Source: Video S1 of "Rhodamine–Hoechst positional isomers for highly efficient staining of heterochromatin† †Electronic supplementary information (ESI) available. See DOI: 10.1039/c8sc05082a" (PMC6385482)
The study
The authors attach fluorescent rhodamine-type dyes to the DNA-binding molecule Hoechst at one of two positions, compare the resulting probes, and use them to image chromatin in living and fixed cells, including by super-resolution STED microscopy.

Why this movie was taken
To follow stained chromatin over time in a living cell. It shows one nucleus of a living human U-2 OS osteosarcoma cell stained with 1 µM 5-610CP-Hoechst; no other treatment is stated. Single panel, single channel, shown in grey: brighter means more probe signal. The probe binds DNA, and Hoechst is reported to favour AT-rich heterochromatin. The cytoplasm and cell outline are not labelled. The movie was deconvolved; it is cited in the STED section, but its caption does not name the imaging mode. The printed clock runs from 0 to 748 s over 400 frames, about 1.9 s per frame if evenly spaced. Scale bar 5 µm.

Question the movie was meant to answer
How does the distribution of stained chromatin in the nucleus behave over about 12 minutes, if it changes at all?

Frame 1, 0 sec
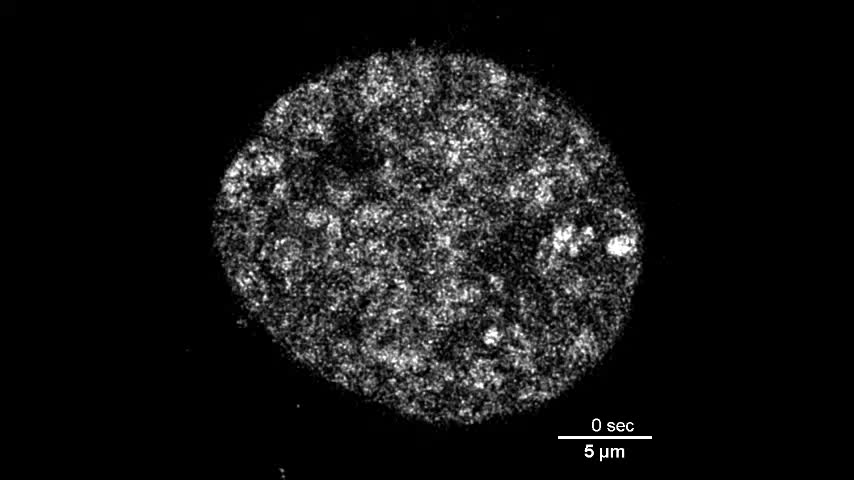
This is an interphase nucleus of a living U-2 OS cell, with its genome decondensed: 5-610CP-Hoechst fills a smooth oval about 23 by 20 µm, and no mitotic chromosomes are visible. DNA wrapped on nucleosomes folds into irregular domains, with compact, mostly silent heterochromatin interspersed with looser, more accessible chromatin. Hoechst sits in the minor groove at AT-rich sequence, so probe signal reports both local DNA density and base composition.

Here, chromatin forms a patchy mesh of denser clumps separated by DNA-poor space. The strongest signal comes from a compact body about 1.5 µm across near the nuclear edge, a lobed cluster just inside it, and a smaller isolated focus. These are probably heterochromatin, perhaps AT-rich satellite repeats. The lobed cluster borders a large weakly stained region, and another lies on the opposite side of the nucleus; both could be nucleoli with heterochromatin at their rims, but no nucleolar marker confirms this. The finest grain may be partly noise sharpened by deconvolution.

In other living cells, chromatin jiggles locally within seconds, driven by thermal and ATP-dependent forces, while tethering to lamina and nucleoli restricts long-range movement. The movie can test whether these domains hold their arrangement over 12 minutes, and whether the whole nucleus moves or deforms.

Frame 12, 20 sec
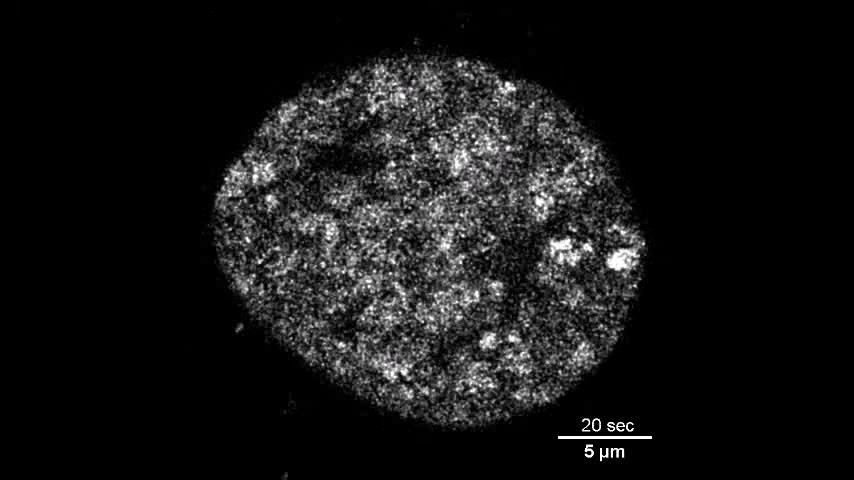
The chromatin keeps its large-scale arrangement while the nucleus turns slightly and gives way along one side. The compact body near the nuclear edge and the lobed cluster move about 0.7 µm along the rim, mostly in the second half of the interval, yet stay about 3 µm apart. The isolated focus moves only about half as far, and in a slightly different direction. Across the whole nucleus the clumps fit a turn of about 2°, while the envelope on the side above the bright pair moves inward by a few tenths of a micrometre. Specks outside the nucleus shift in inconsistent directions, so they neither show nor exclude a little stage drift.

A small rotation with deformation fits best, probably through cytoskeletal forces passed across the envelope by LINC complexes, with lamina-bound chromatin carried along. Unlabelled actin and microtubules leave the cause untested.

Chromatin also closes a narrow dark slit that at first ran from the opposite weakly stained region almost to the envelope: it is clear until about 13 s and gone by 19 s, leaving that region flatter. A gap between domains could have closed, or a thin infolding could have left the imaged section.

The finest grain differs from frame to frame while clumps persist, supporting a large noise contribution, so nucleosome-scale motion cannot be read from it.

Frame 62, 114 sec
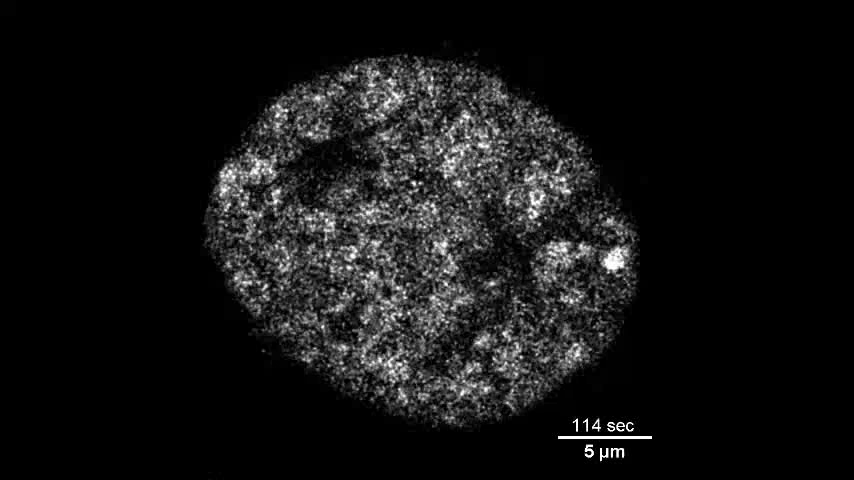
The nucleus probably folds its envelope beside the weakly stained region farthest from the bright pair, while its chromatin neighbourhoods hold. From about 24 s a thin oblique cleft, 3–4 µm long, runs from that region toward the nuclear edge; it is sharpest at about 40–85 s and fades by about 110 s. At 52–75 s the envelope there is also dented, and a crooked line of stronger probe signal leads inward from the dent. A dent in the outline continuing as a lined cleft is what an infolding with lamina-associated heterochromatin would look like, although a gap between domains is possible and no lamin label decides.

The lobed cluster loses a little over a tenth of its probe signal relative to the nucleus, mostly after 60 s, but remains clearly brighter than its surroundings; the isolated focus dims too. The compact body beside the envelope does not, so uniform bleaching cannot explain this. The cluster stays about 3 µm from the compact body, so it is probably partly leaving focus; local decompaction is also possible, and a single plane cannot separate the two.

The section narrows by about 4% by 45 s, and the envelope flattens on the side above the bright pair. Changing cytoskeletal load would fit, but remains a guess. By 114 s the weakly stained region is wider and darker, so its earlier flattening was not lasting.

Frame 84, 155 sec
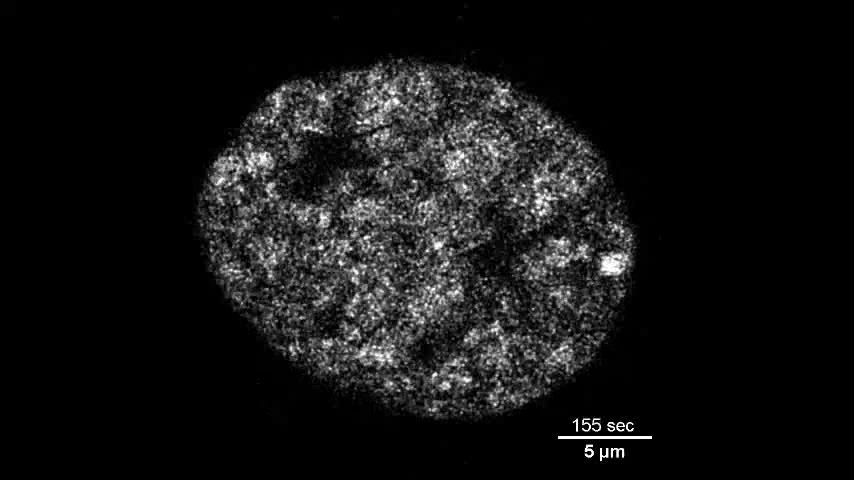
The nucleus turns slightly and deforms again while its chromatin domains keep their order. Clumps near opposite ends move in opposite directions along the rim, the compact body by about 0.3 µm and those at the far end by about 0.4 µm. Clumps along the lower edge move farther, up to about 1 µm, so a rotation of two or three degrees is probably combined with uneven strain.

The envelope rounds out where it had flattened above the bright pair, so that deformation was at least partly reversible. Meanwhile a shoulder bounded by a shallow notch persists near the other large weakly stained region, close to where the envelope was dented at 52–75 s. Shifting cytoskeletal load on a pliable lamina could do both.

That region becomes rounder and darker, and from about 125–135 s a thin bright edge and a short dark cleft border it again, along the line the longer cleft took before about 110 s. Reappearance on the same boundary fits an envelope fold moving through the section, though perinucleolar heterochromatin beside a nucleolus could give the bright edge.

The lobed cluster dims a little further, reaching about four-fifths of its starting contrast by 155 s, while the compact body holds its own. It remains about 3 µm from the compact body, leaving focus change and decompaction unresolved.

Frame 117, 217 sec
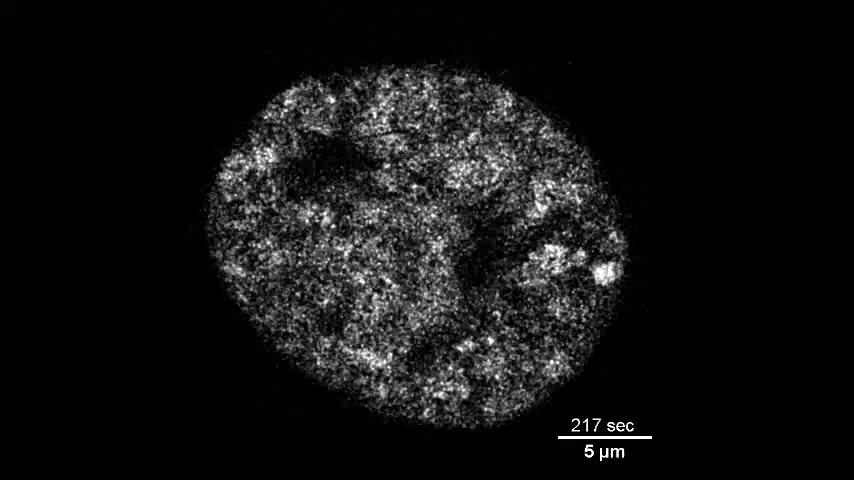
The nucleus contracts along its long axis and turns slightly while its chromatin map holds. The envelope at the end opposite the bright pair moves inward by about 0.6 µm, mostly after 175 s, and the end beside the compact body retreats about 0.5 µm, mainly in the last 20 s. The section shortens by roughly 5% with little change in width. Clumps at the two ends move inward and in opposite directions along the rim, consistent with a turn of about 2°. Cytoskeletal squeezing or tilt out of the plane could each do this.

The lobed cluster regains strong probe signal from about 187 s, still about 3 µm from the compact body. This favours re-entry into the section over lasting decompaction, though recompaction is not excluded. The weakly stained region beside it widens and darkens, while the opposite one flattens again and loses much of its thin bright edge, as expected if differently placed parts of possible nucleoli cross the imaged plane.

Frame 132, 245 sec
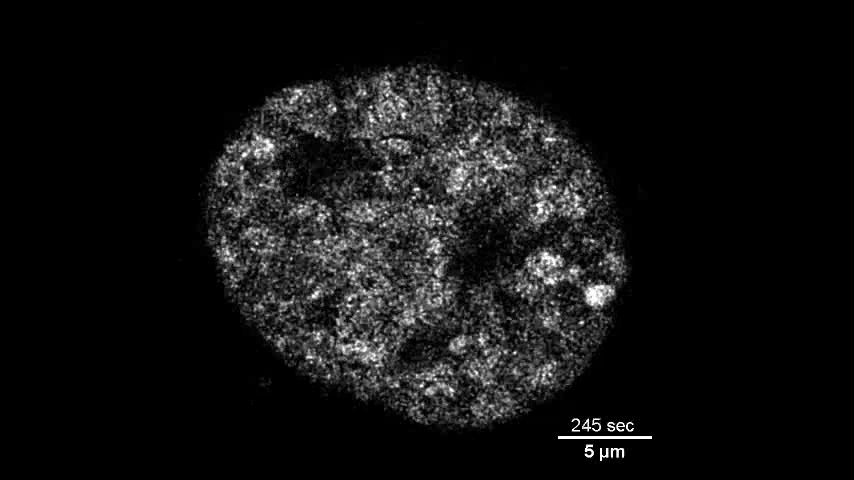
The nucleus turns a few more degrees the same way, and its chromatin shears slightly as it goes. Clumps at opposite ends again move in opposite directions along the rim, while those along the lower edge move toward the end opposite the compact body.

The turn is not rigid. The compact body slides steadily by about 1.2 µm, whereas the lobed cluster moves only about 0.5 µm, mostly before 235 s. Their spacing stays near 3 µm, but the line joining them swings by about 13°, while the nucleus as a whole turns only about 3°. Peripheral chromatin bound to the lamina could follow the envelope while a cluster beside a possible nucleolus lags, although tilt could contribute.

The shoulder near the opposite weakly stained region becomes a rounded lobe set off by a deep notch, sharpest at about 227–240 s and still present, a little shallower, at 245 s. The lobe carries a brighter rim of chromatin, and the short cleft along the weakly stained region lies just inside it. A notch in the outline shows that the envelope itself yields here, which makes a fold a better explanation for the cleft than a gap in chromatin alone. Changing cytoskeletal load is a probable cause.

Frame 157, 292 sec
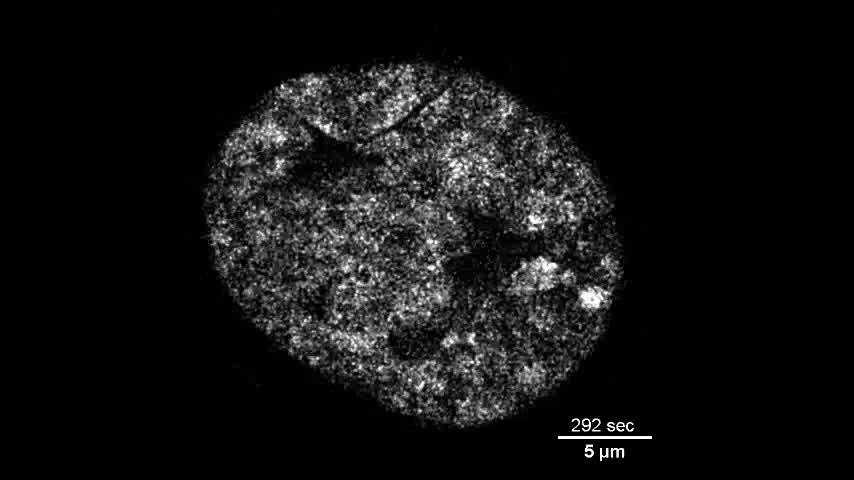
The nuclear envelope is probably folding into the nucleus beside the weakly stained region farthest from the compact body, where similar clefts have come and gone since about 24 s. The short cleft bordering that region reaches almost to the nuclear edge by about 252 s, as the notch in the outline smooths, and then persists. By 292 s it forms an arc roughly 8 µm long, longer than any before, setting off a cap of chromatin. A thin line of stronger probe signal follows much of the cap side, as expected if lamina-associated heterochromatin lined the fold. A heterochromatin shell confined to a nucleolus should not extend this far, so the fold explanation gains ground, although a tilted section or a gap between chromatin domains could also produce the cleft. Without a lamin label, none of these is proven.

At the end of the interval, from about 291 s, a second thin curved line of probe signal appears, running from the lobed cluster toward the lower part of the nucleus; it may be another lined fold.

The weakly stained region beside the cap narrows, mostly by 292 s, perhaps as the fold presses on it. Elsewhere, chromatin keeps its order while the nucleus turns about 3° farther the same way; the lobed cluster moves about 0.4 µm but stays about 3 µm from the compact body.

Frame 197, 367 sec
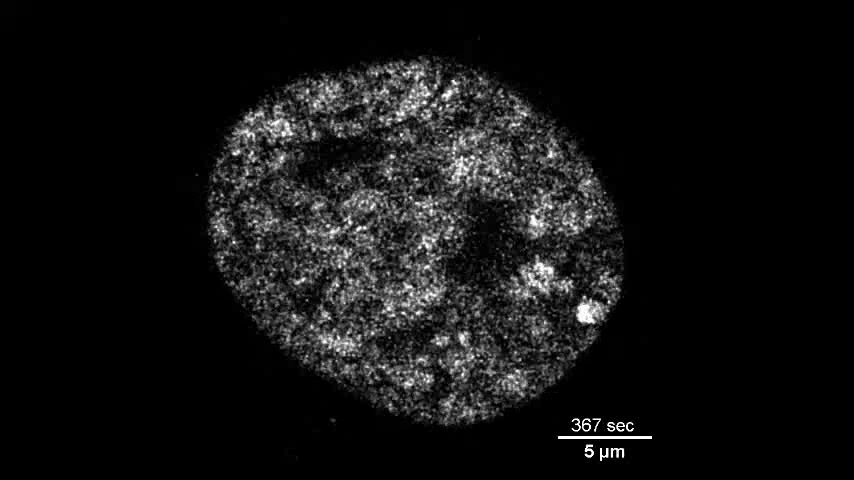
The nucleus loses most of its infolded boundary from the imaged section, while its chromatin map holds. The arc-shaped cleft stays visible until about 343 s, often broken midway, fragments by 354 s, and by 367 s leaves only a short trace near the nuclear edge; its bright lining fades with it. The chromatin cap remains in place, so the cleft was not a lasting gap between domains. A shallow envelope wrinkle that relaxed or tilted out of focus fits best, though still without a lamin label. The neighbouring weakly stained region widens at about 317–343 s with the cleft present and narrows again as it vanishes, weakening my suggestion that the fold compressed it.

The curved line from the lobed cluster is clearest at about 294–311 s, as an arc 4–5 µm long reaching a pair of small foci. It fades after about 322 s, returns faintly at about 362 s and is almost gone at 367 s. A second wrinkle crossing the section would look like this.

Rotation continues the same way, by 3–4° and unevenly: the compact body moves about 0.8 µm along the rim and some lower clumps about 1 µm, but the lobed cluster only about 0.3 µm. This again suggests that peripheral chromatin follows the envelope more closely than chromatin beside a possible nucleolus.

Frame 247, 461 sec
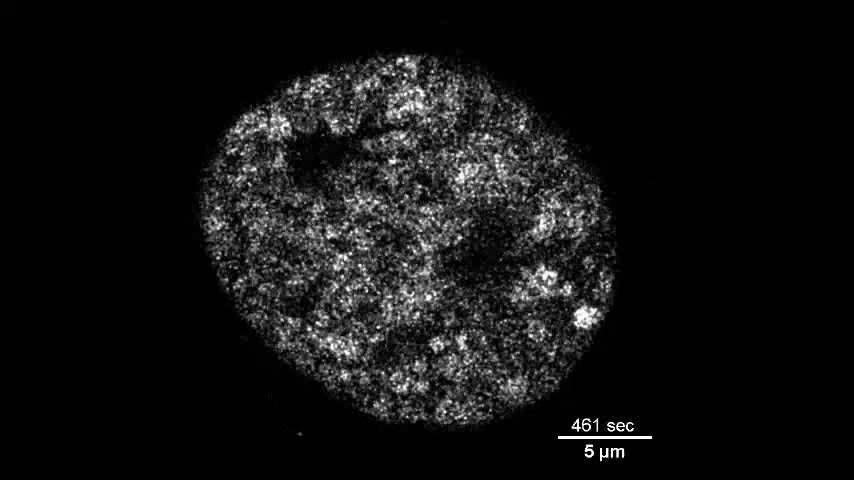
The nucleus largely stops turning, while two probable envelope wrinkles pass in and out of the imaged section. The thin line of probe signal running from the lobed cluster toward the lower part of the nucleus returns by about 375 s on the course it had at 294–322 s. It remains an arc about 5 µm long for roughly a minute, with gaps, breaks up at about 444–452 s and has faded by 461 s. Lamina-associated heterochromatin lining a fold would look like this, although no lamin label confirms it.

The cleft under the chromatin cap returns with its bright lining at about 375–399 s. From about 426 s it is replaced by shorter dark prongs beside the weakly stained region, one of which rises through the cap toward the envelope at about 431–442 s. Its loss at 367 s was therefore not lasting, and its reuse of the same boundary suggests a persistent crease moving through focus or repeatedly relaxing.

The whole section turns only about 1° and its outline shifts about 0.3 µm away from the compact-body end; the compact body and the lobed cluster each move about 0.3 µm and keep their spacing. By 461 s the nucleolus-like region beside the cluster fills partly with signal, probably as its edge enters the section.

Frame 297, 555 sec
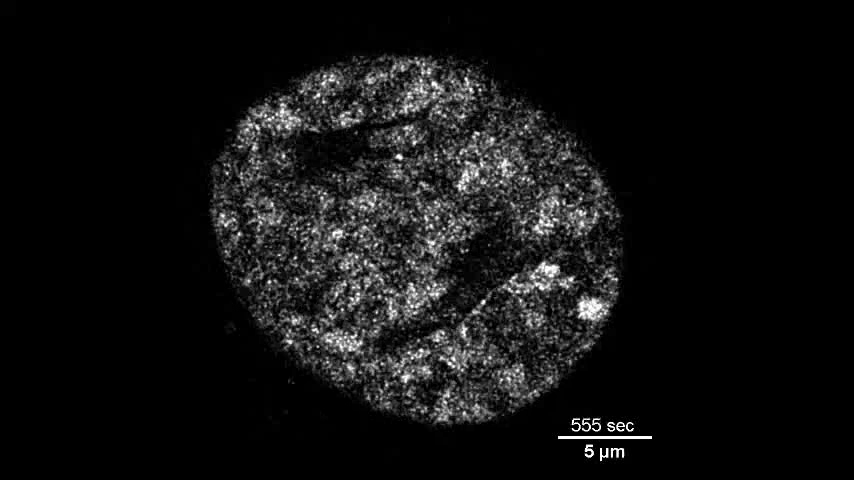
The nucleus brings both probable envelope wrinkles into the imaged section together. The line running from the lobed cluster shows as a short piece at about 476–482 s and is almost absent at about 487–504 s. It returns from about 510–516 s, and by 555 s a dark cleft about 8 µm long carries a bright lining on the cluster's side. The cleft under the chromatin cap is visible by 493 s, wavers, then lengthens to about 7 µm by 555 s. Recurrence at the same chromatin boundaries favours lasting creases lined by heterochromatin over chance gaps. Actin cables above a nucleus can press grooves into it, but excess envelope may also fold passively: U-2 OS nuclei wrinkle when actin is disrupted, and only some spontaneous wrinkles in other cells coincide with actin or microtubules [PMC13650492]. Refocusing could also reveal existing folds.

The compact body slides about 0.2 µm along the rim by about 490 s, then back about 0.7 µm, while the outline shifts about 0.4 µm toward its end, mostly after 523 s. Nuclear length barely changes and there is almost no net turn, so in-plane squeezing is not evident. The possible nucleolus beside the cluster darkens again, so its filling at 461 s was transient.

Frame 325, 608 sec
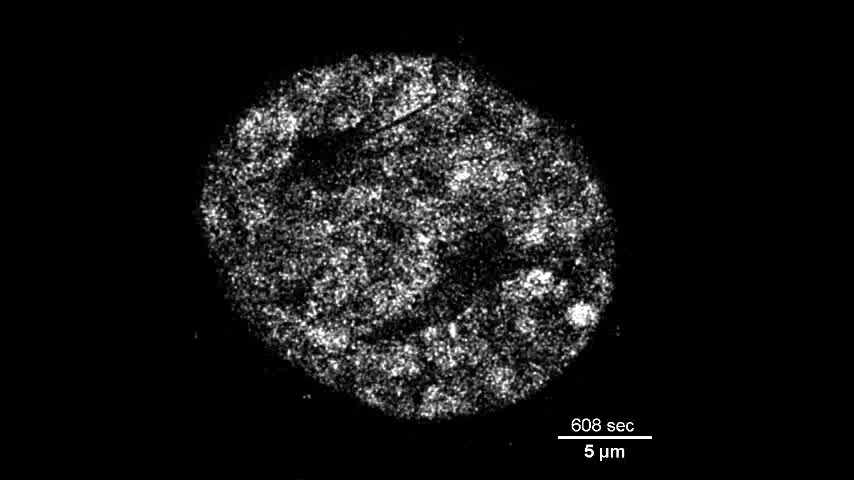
The nucleus shifts about 0.4 µm away from the compact-body end and probably resumes its slight turn. The outline moves mostly by 591 s. The compact body's movement along the rim comes mainly after that, fitting a turn of about 2° in the earlier direction. The compact body and lobed cluster each move 0.5–0.6 µm and stay 3 µm apart, so this time they travel together. That weakens my suggestion that chromatin beside a possible nucleolus generally lags behind the periphery.

Both probable wrinkles persist, but their visible stretches change. The bright lining from the cluster stays continuous over several micrometres until about 598 s and is reduced to fragments by 608 s. The cleft under the cap shortens at about 583–587 s, then returns as a straighter, steeper slit about 4 µm long. A curved crease crossing the section at changing depth would explain this, though it could also be reshaping.

At about 607 s the whole nucleus becomes roughly a fifth brighter from one frame to the next, after a slow fall in signal. A change this sudden and uniform is not chromatin condensing and probably comes from acquisition or processing, so signal levels should not be compared across it.

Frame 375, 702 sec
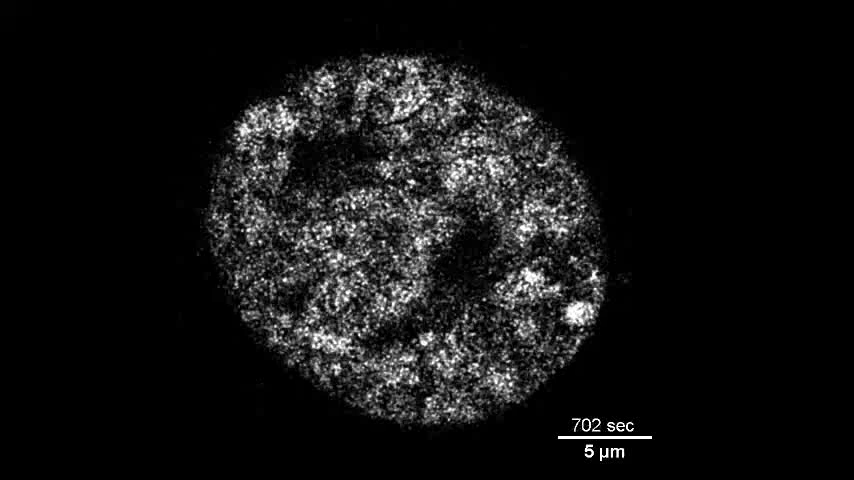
The nucleus stops turning and becomes slightly rounder while its chromatin map holds. Its lower edge moves out by about 0.3 µm; both ends then move inward, mainly after 669 s, so the long axis shortens by about 3%. This repeats the contraction seen by 217 s and fits fluctuating cytoskeletal load, although tilt could mimic it. The compact body ends within about 0.2 µm of its starting place and the lobed cluster shifts inward by about 0.4 µm, so the turn resumed by 608 s did not continue.

The bright lining from the cluster loses visible length: it is thin but traceable until about 640 s, then dwindles to short pieces and is almost gone by 702 s. The cleft under the cap thins at about 620–632 s, strengthens again at about 670–677 s, and ends as a curved trace about 3 µm long beneath the brightest part of the cap. From about 650–660 s another dark slit opens through the cap, rising from the weakly stained region toward the envelope, as one did briefly at 431–442 s and as in the opening seconds. It persists to 702 s, with a shallow notch in the outline nearby, suggesting a recurrently pliable site. Partial relaxation, a new fold or a focus change could each contribute.

The possible nucleolus beside the cluster becomes darker and more compact, probably through a changed section.

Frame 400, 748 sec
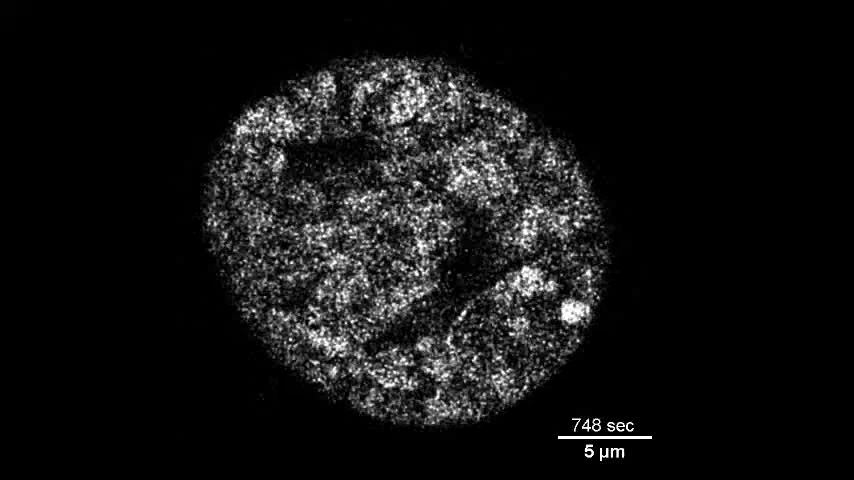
The nucleus brings the wrinkle beside the lobed cluster back into the section, while the chromatin cap stays divided by a dark slit. After a faint stub at about 703–718 s, the bright lining reappears from about 729 s and by 748 s runs about 4 µm from the cluster, with the adjoining weakly stained region drawn into a dark band alongside. The cleft under the cap varies in length but keeps a short piece, about 2–4 µm, throughout. The slit rising through the cap from the opposite weakly stained region sharpens after about 718 s and nearly reaches the envelope by 748 s, close to where a slit stood in the first seconds. These features change unequally, which argues against a uniform focus shift; tilt or local flexing of the envelope would fit.

The long axis regains about 0.4 µm by 720 s and then gives a little back, so the recent shortening was partly reversible. The compact body moves inward about 0.2 µm, mostly at the end, and remains about 3 µm from the cluster.

Over 12 minutes, then, large chromatin domains keep their neighbours while the nucleus shifts, turns and flexes, with no progressive condensation evident. Without lamin or cytoskeletal labels, the folds and forces remain inferred.

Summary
This interphase U-2 OS nucleus keeps its DNA as a patchy mesh of dense and loose chromatin around two weakly stained regions, possibly nucleoli. Probe signal reports DNA density and AT content together. Large domains keep their neighbours throughout: a compact body near the nuclear edge and a lobed cluster stay about 3 µm apart from 0 to 748 s.

The nucleus itself moves. It turns about 18° overall, roughly two-thirds of it by 292 s and most by 367 s, with uneven strain. It repeatedly shortens and partly recovers (shortened by 217 s and again by 702 s), and its section loses about 8% of its area, mostly by 217 s. These movements probably reflect cytoskeletal forces on a flexible envelope, though tilt could mimic the shape changes. The cluster loses about a fifth of its contrast between about 60 and 155 s and regains it by about 190 s, most simply by partly leaving and re-entering the section.

Clefts come and go in the chromatin. Beside the weakly stained region far from the compact body, one appears at 24–107 s, with a dent in the envelope, reaches about 8 µm by 292 s, mostly vanishes by 367 s, then recurs. A second boundary, lined by strong probe signal and running from the cluster, is seen at 291–322 s, again at about 375–445 s, sharpens at 555 s and returns at 748 s. A slit through the chromatin cap is present in the first seconds and from about 655 s. All are probably envelope wrinkles.

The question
The movie answers the question partly. At the micrometre scale the distribution is stable: comparing 0, 155, 292, 555 and 748 s, the main domains keep their order while being carried, turned and slightly sheared with the nucleus. I saw no progressive condensation or dispersal. Overall signal falls by about 17% up to 606 s, probably bleaching, then jumps by a fifth within one frame, which is not a chromatin response. Local changes do occur, including cluster dimming (60–190 s), changing outlines of the weakly stained regions, and recurring clefts, but a single section cannot separate reorganisation from tilt or refocusing. Finer chromatin motion is unanswered, because the grain changes between frames and is partly noise. One nucleus without an unstained control also cannot show whether the probe affects this behaviour.

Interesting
1. The clefts recur at the same chromatin boundaries, with bright linings mainly on one side, and the first comes with a dent in the outline. They could be lasting envelope creases. Confidence is moderate, since a symmetric fold should be lined on both sides; perinucleolar chromatin is an alternative. Cables could press them in, or excess envelope could fold as the nucleus rounds; U-2 OS nuclei wrinkle after actin disruption [PMC13650492], so removing actin alone would not decide. Lamin, nucleolar and live actin labels with fast z-stacks would.

2. The nucleus turns mostly early, with regions moving unequally. Dynein and microtubules rotate nuclei in other cells. I am fairly sure of the turn, but its cause is a guess, and loose coupling of interior to periphery is uncertain because the lag was inconsistent. Nocodazole, LINC disruption and 3D tracking of labelled loci would test both.

3. The compact body and cluster keep their spacing while the line between them swings by about 27°, more than the nucleus turns. They may be AT-rich satellite heterochromatin held by surrounding chromatin. The spacing is clear, their identity is not. Satellite FISH and H3K9me3 staining of the same nucleus after imaging would identify them.

